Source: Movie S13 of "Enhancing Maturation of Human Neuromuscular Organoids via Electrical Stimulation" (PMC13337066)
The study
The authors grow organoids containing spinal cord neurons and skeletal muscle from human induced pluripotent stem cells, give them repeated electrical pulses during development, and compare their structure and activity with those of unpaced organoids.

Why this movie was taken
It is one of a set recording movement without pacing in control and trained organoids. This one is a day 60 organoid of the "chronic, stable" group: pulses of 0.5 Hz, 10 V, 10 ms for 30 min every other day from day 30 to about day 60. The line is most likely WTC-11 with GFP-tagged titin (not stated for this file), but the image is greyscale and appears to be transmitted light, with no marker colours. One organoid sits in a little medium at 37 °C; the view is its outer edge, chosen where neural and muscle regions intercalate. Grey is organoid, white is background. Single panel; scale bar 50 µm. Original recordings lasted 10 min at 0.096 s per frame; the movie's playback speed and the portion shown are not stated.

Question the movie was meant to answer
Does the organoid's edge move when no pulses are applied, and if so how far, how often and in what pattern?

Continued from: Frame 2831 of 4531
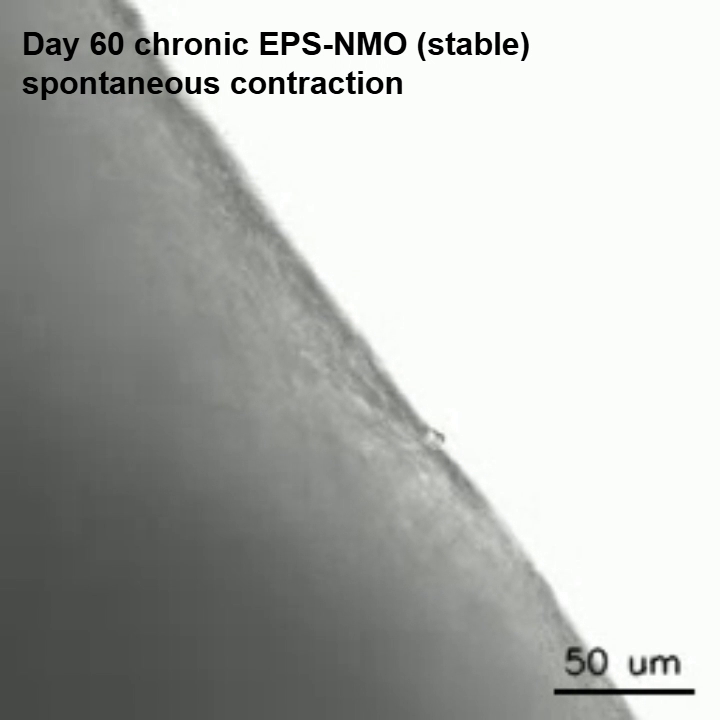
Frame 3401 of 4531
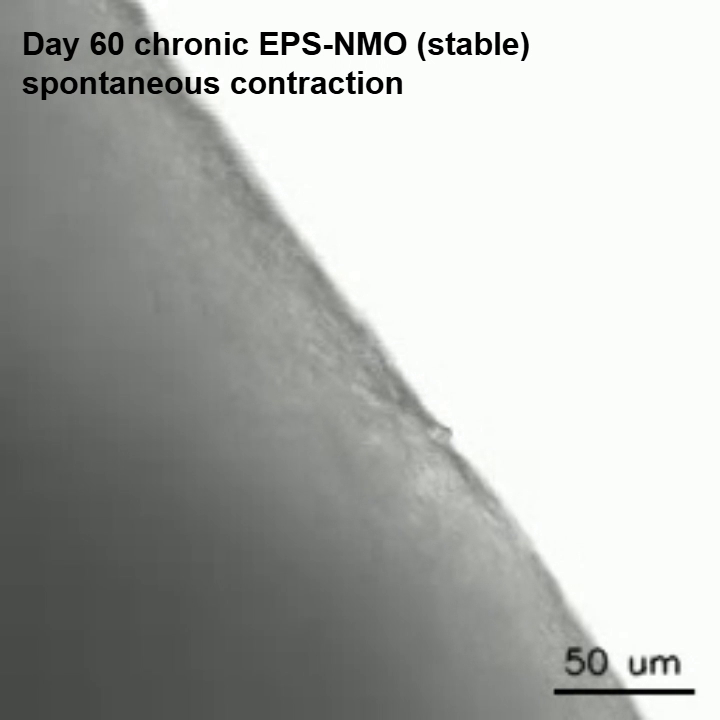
The organoid lets go of the small inward tug described last time and then settles back into slow creep, so that tug now looks more like a brief, weak contraction than a slip. Its small surface body regained part of the distance almost at once, stayed about 2 µm inward for some 20 frames, and returned fully within the first sixth of the interval, with 1-2 µm back along the rim. The margin returned with it. As calcium is pumped back and cross-bridges detach, stretched tissue would probably recoil like this, although a nudged organoid could also rebound. This tug was held longer than the earlier brief ones, which could mean repeated firing of the same fibres or simply slower settling.

The surface then gained only about another micrometre outward, while the body slid about 1-2 µm along the rim again. Later shifts of about a micrometre barely exceed sampling scatter, so I do not count them as further twitches. Body and adjacent rim moved together, so local shortening is still undetected. Unequal events at uneven intervals suggest sporadic activity rather than rhythm, with neural drive untested.

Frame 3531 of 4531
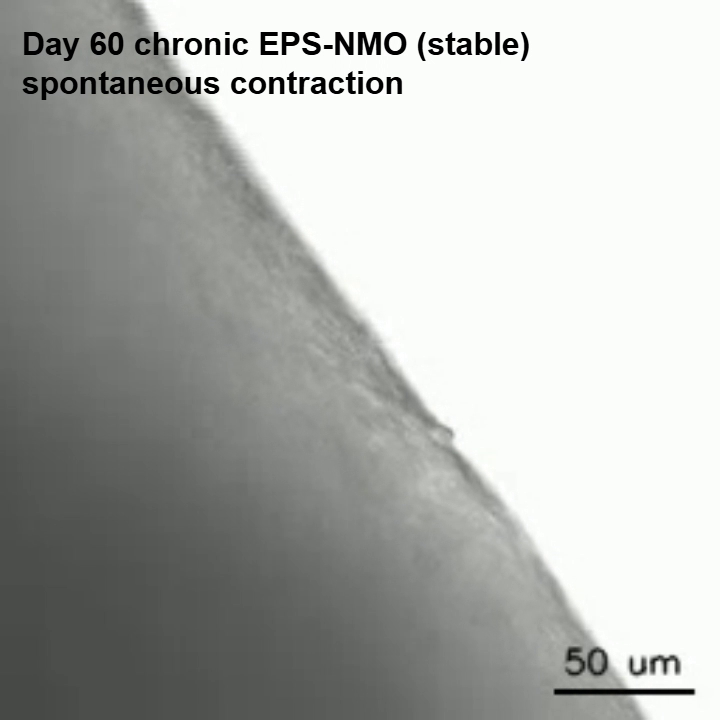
The organoid is mechanically quiet over this interval, so the small tug and release I described earlier were not followed by another visible contraction. Its surface body shifted by about a micrometre or less. The margin crept outward by roughly 0.5-1.5 µm, with no quick step or reversal above the sampling scatter.

The body, the adjacent rim and the streaks behind them kept their arrangement, so the surface layer shows no measurable shortening. The residual creep is probably passive settling or slow easing of stress in the tissue, though gently falling muscle tone would look the same.

This stillness fits activity that is sporadic rather than rhythmic. The fibres may be electrically silent here, or active too weakly or too deep to move this flank; twitches that recover between sampled moments would also be missed.

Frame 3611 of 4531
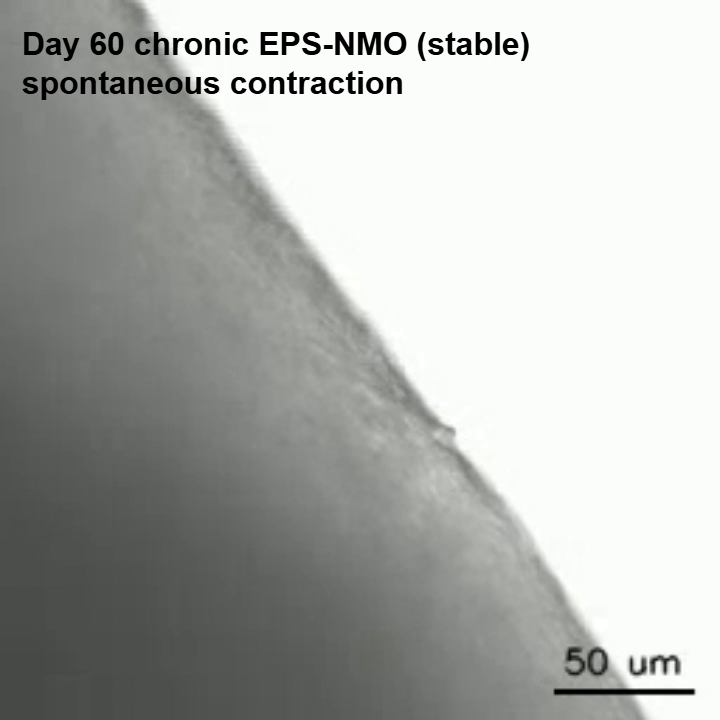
The organoid probably gives two more brief, weak contractions, because its flank twice dips inward and comes straight back with almost no net change. The first comes at the start of the interval, near frame 3537: the small surface body draws in about 2 µm, and the margin about 4 µm at one end but hardly at all at the other. The second, near frame 3601, takes the body about 2 µm inward and 1.5 µm along the rim, with the margin drawn in 1-3 µm. Each has recovered by about eight frames later, and the flank is still in between.

A few fibres shortening out of view and relaxing as calcium is pumped back would do this. The very uneven first dip suggests a pull concentrated near one end, or a slight turn of the organoid. Body and nearby rim move together, so local shortening remains undetected. Each dip rests on one sampled moment, so a shake of the dish is possible. The long stillness described last time has ended, and the events remain irregular, with neural drive untested.

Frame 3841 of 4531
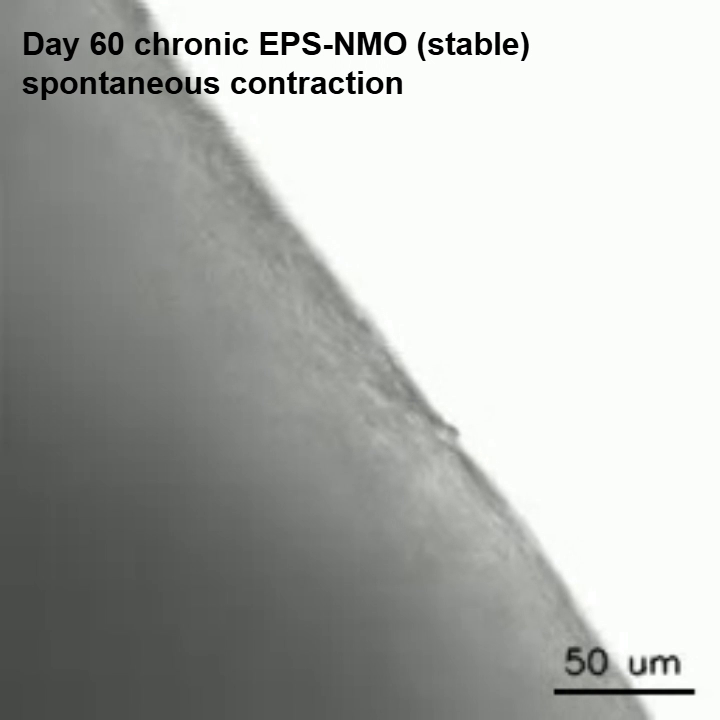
The organoid gives one more weak inward dip at the start of this interval and is then almost still. Near frame 3617 its small surface body draws in about 1.4 µm and the margin by up to about 1.5 µm, and both are back about eight frames later. Coming so soon after the last dip, this could be the same fibres firing again, but a rocking organoid would also move twice. For most of the remaining interval the body stays within about half a micrometre.

At the very end the body sits roughly 1 µm further outward, and the margin has advanced about 0.5-1 µm. That change runs opposite to the earlier tugs, so I do not count it as a contraction. Deeper streaks and the band behind the rim changed texture at the same time, suggesting that the tissue rolled or tilted slightly. A release of residual tension or weak shortening elsewhere could do this, but so could passive settling. Body and nearby rim remain together, without measurable surface shortening. A close pair of dips followed by a long pause fits sporadic rather than rhythmic activity.

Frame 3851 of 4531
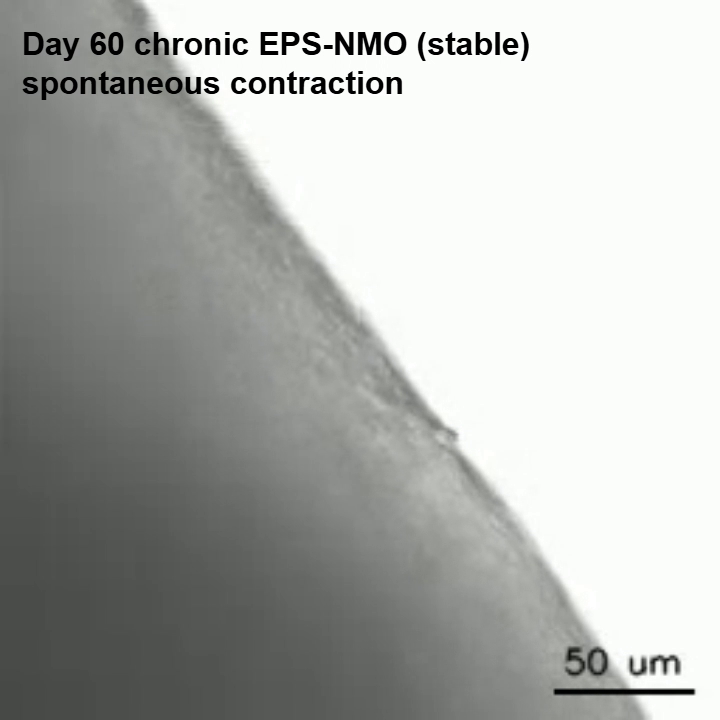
The organoid takes back the small outward shift I noted just before, so the flank made a brief outward excursion and returned. The rim draws in by roughly 0.5-1 µm on either side of the small surface body, and the body moves in by about 1 µm with it. Most of the change occurs within the first five frames, too fast for the slow creep, and it leaves the flank about where it had rested earlier.

I treated the outward shift as a probable tilt or settling step, but its quick and complete reversal makes passive settling less likely. Fibres may have briefly shortened elsewhere, pushing this flank out, and then relaxed as calcium was pumped back. The return ends at the former resting position rather than beyond it, so a fresh inward tug is not needed. Streaks just behind the rim changed texture, so a slight roll probably contributes, and a shaken dish could look similar. The size is close to the detection limit, and neural drive is untested.

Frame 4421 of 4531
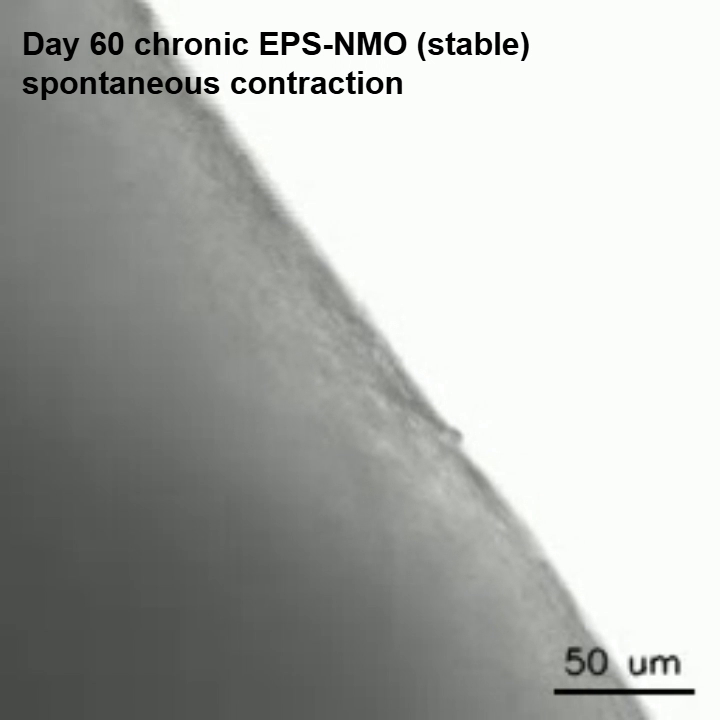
The organoid is mechanically quiet again, and its flank creeps slowly outward rather than contracting. Over nearly 600 frames the small surface body moved only about 1 µm into the medium and 1-2 µm along the rim, and the nearby margin advanced by about a micrometre or less. This came in sub-micrometre increments, with no inward dip as clear as the earlier ones.

The creep is the slowest yet over so long a stretch, as expected if stress in the tissue has nearly eased. Passive settling of a loose organoid would look the same. Streaks behind the rim changed texture while the body and its neighbouring rim stayed together, so the tissue is probably still rolling slightly, and no surface shortening is measurable.

If the earlier quick movements were muscular, contraction here is irregular, with small tugs in loose clusters and long pauses between them. Twitches that recovered between samples could be missed, and whether motor neurons or the fibres themselves start them remains untested.

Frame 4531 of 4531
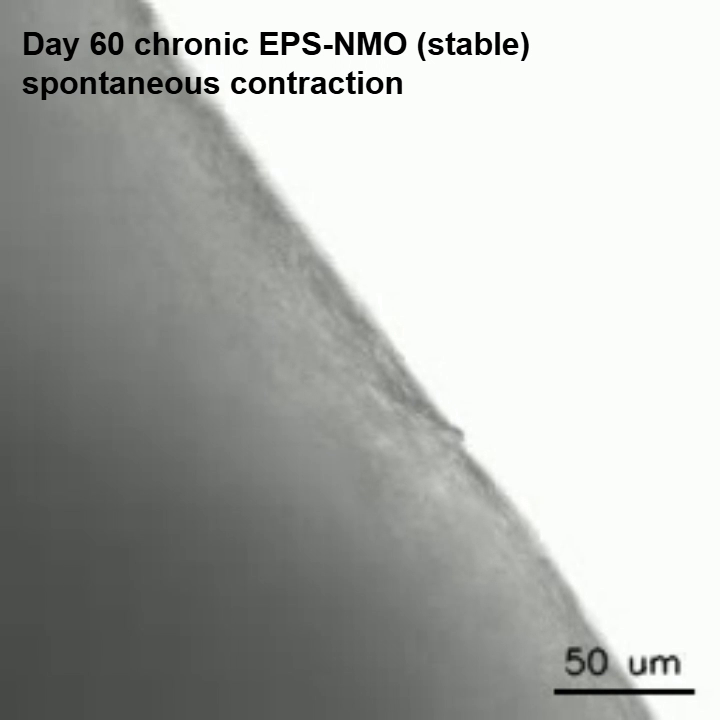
The organoid ends the recording mechanically quiet, with no further pull at any sampled moment. Its small surface body moves less than a micrometre, while the margin gains roughly 1 µm outward. The body and adjacent rim keep their arrangement, so the surface layer shows no measurable shortening. This remaining creep is close to sampling scatter and probably reflects passive settling or slow easing of tissue stress.

Taken together, the unpaced flank showed one large, fast inward pull with a smooth, decelerating and essentially complete recovery, several weak movements of about 1-4 µm, most of them later than the pull, and long pauses. If these were muscular, the fibres contract sporadically rather than rhythmically, with very unequal numbers or forces recruited each time. Bursting motor neurons could produce the large event and scattered fibre activity the small ones, but that is a guess. Separating neural drive from muscle-intrinsic firing would need receptor block or calcium imaging, and comparison with unpaced organoids is needed to judge any effect of training.

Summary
In this organoid, spinal cord neurons and muscle fibres grow together. Fibres shorten when calcium lets myosin pull on actin and relax as calcium is pumped back, so movement of the rim can report force inside, whether neurons or the fibres trigger it. Frames are the only safe clock: brief holds during fast movement suggest repeated images, so seconds cannot be assigned.

After a quick shift by frame 11, the flank crept outward at a falling rate until frame 1991. By frame 2001 it had pulled inward by about 30-47 µm within eight frames. It regained about a fifth by frame 2011, half by 2021, roughly four fifths by 2031 and essentially all by 2321, along a smooth, decelerating course. Weaker inward movements of about 1-4 µm followed near frames 2049, 2121, 2161, 2329, 2753, 2831, 3537, 3601 and 3617, between stretches of quiet creep. The surface mostly moved as a unit, so fibres probably shortened deeper or out of view.

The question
The movie answers this partly. The edge clearly moves without pulses. The strongest evidence is the pull in frames 1991-2001 and its return by 2321. One large and about nine weak inward events appear from there on, irregularly spaced and partly clustered, so the pattern is sporadic rather than rhythmic. Most weak events rest on one or two sampled moments; the one at 2831 lasted some 30 frames or more. Before the large pull only wobbles of about a micrometre interrupt the creep. The rate per minute is unknown, and still briefer twitches could be missed. Muscle contraction is likely for the large event but unproven, and neural drive is untested. In related human sensorimotor organoids, curare and botulinum toxin abolished spontaneous contractions (PMC8346474), so neural drive is plausible here.

A companion movie of an unpaced day 60 control shows three small inward movements of about 1-2 µm and no large pull, but one organoid per group cannot show an effect of training.

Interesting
1. The recovery starts slowly, speeds up and then slows, as in a single relaxation with viscoelastic recoil. The creep from frame 1 has a similar fast-then-slow shape, so the recording may open during the tail of an earlier pull. The shape of the recovery is clear; the earlier pull is a guess. A longer recording with calcium imaging would test it.

2. Events differ about tenfold or more in size, and most of the weak ones follow the large pull. Synchronous motor neuron bursts could recruit many fibres, while scattered fibre firing gives small tugs; rocking of a disturbed organoid could also explain them. The size difference is clear, the explanation a guess. Curare should remove only the neurally driven events, and an anchored organoid with fiducial beads would exclude jolts.

3. The slow outward creep resumes after the pull, leaving the rim about 21-30 µm beyond its starting position. The companion movies of an unpaced control and of an organoid from the "increasing" group also creep outward by tens of micrometres, so this is probably not caused by the stable training. Settling and rolling are most likely, but falling muscle tone could contribute. Tracking the whole outline with and without a myosin inhibitor would separate these.

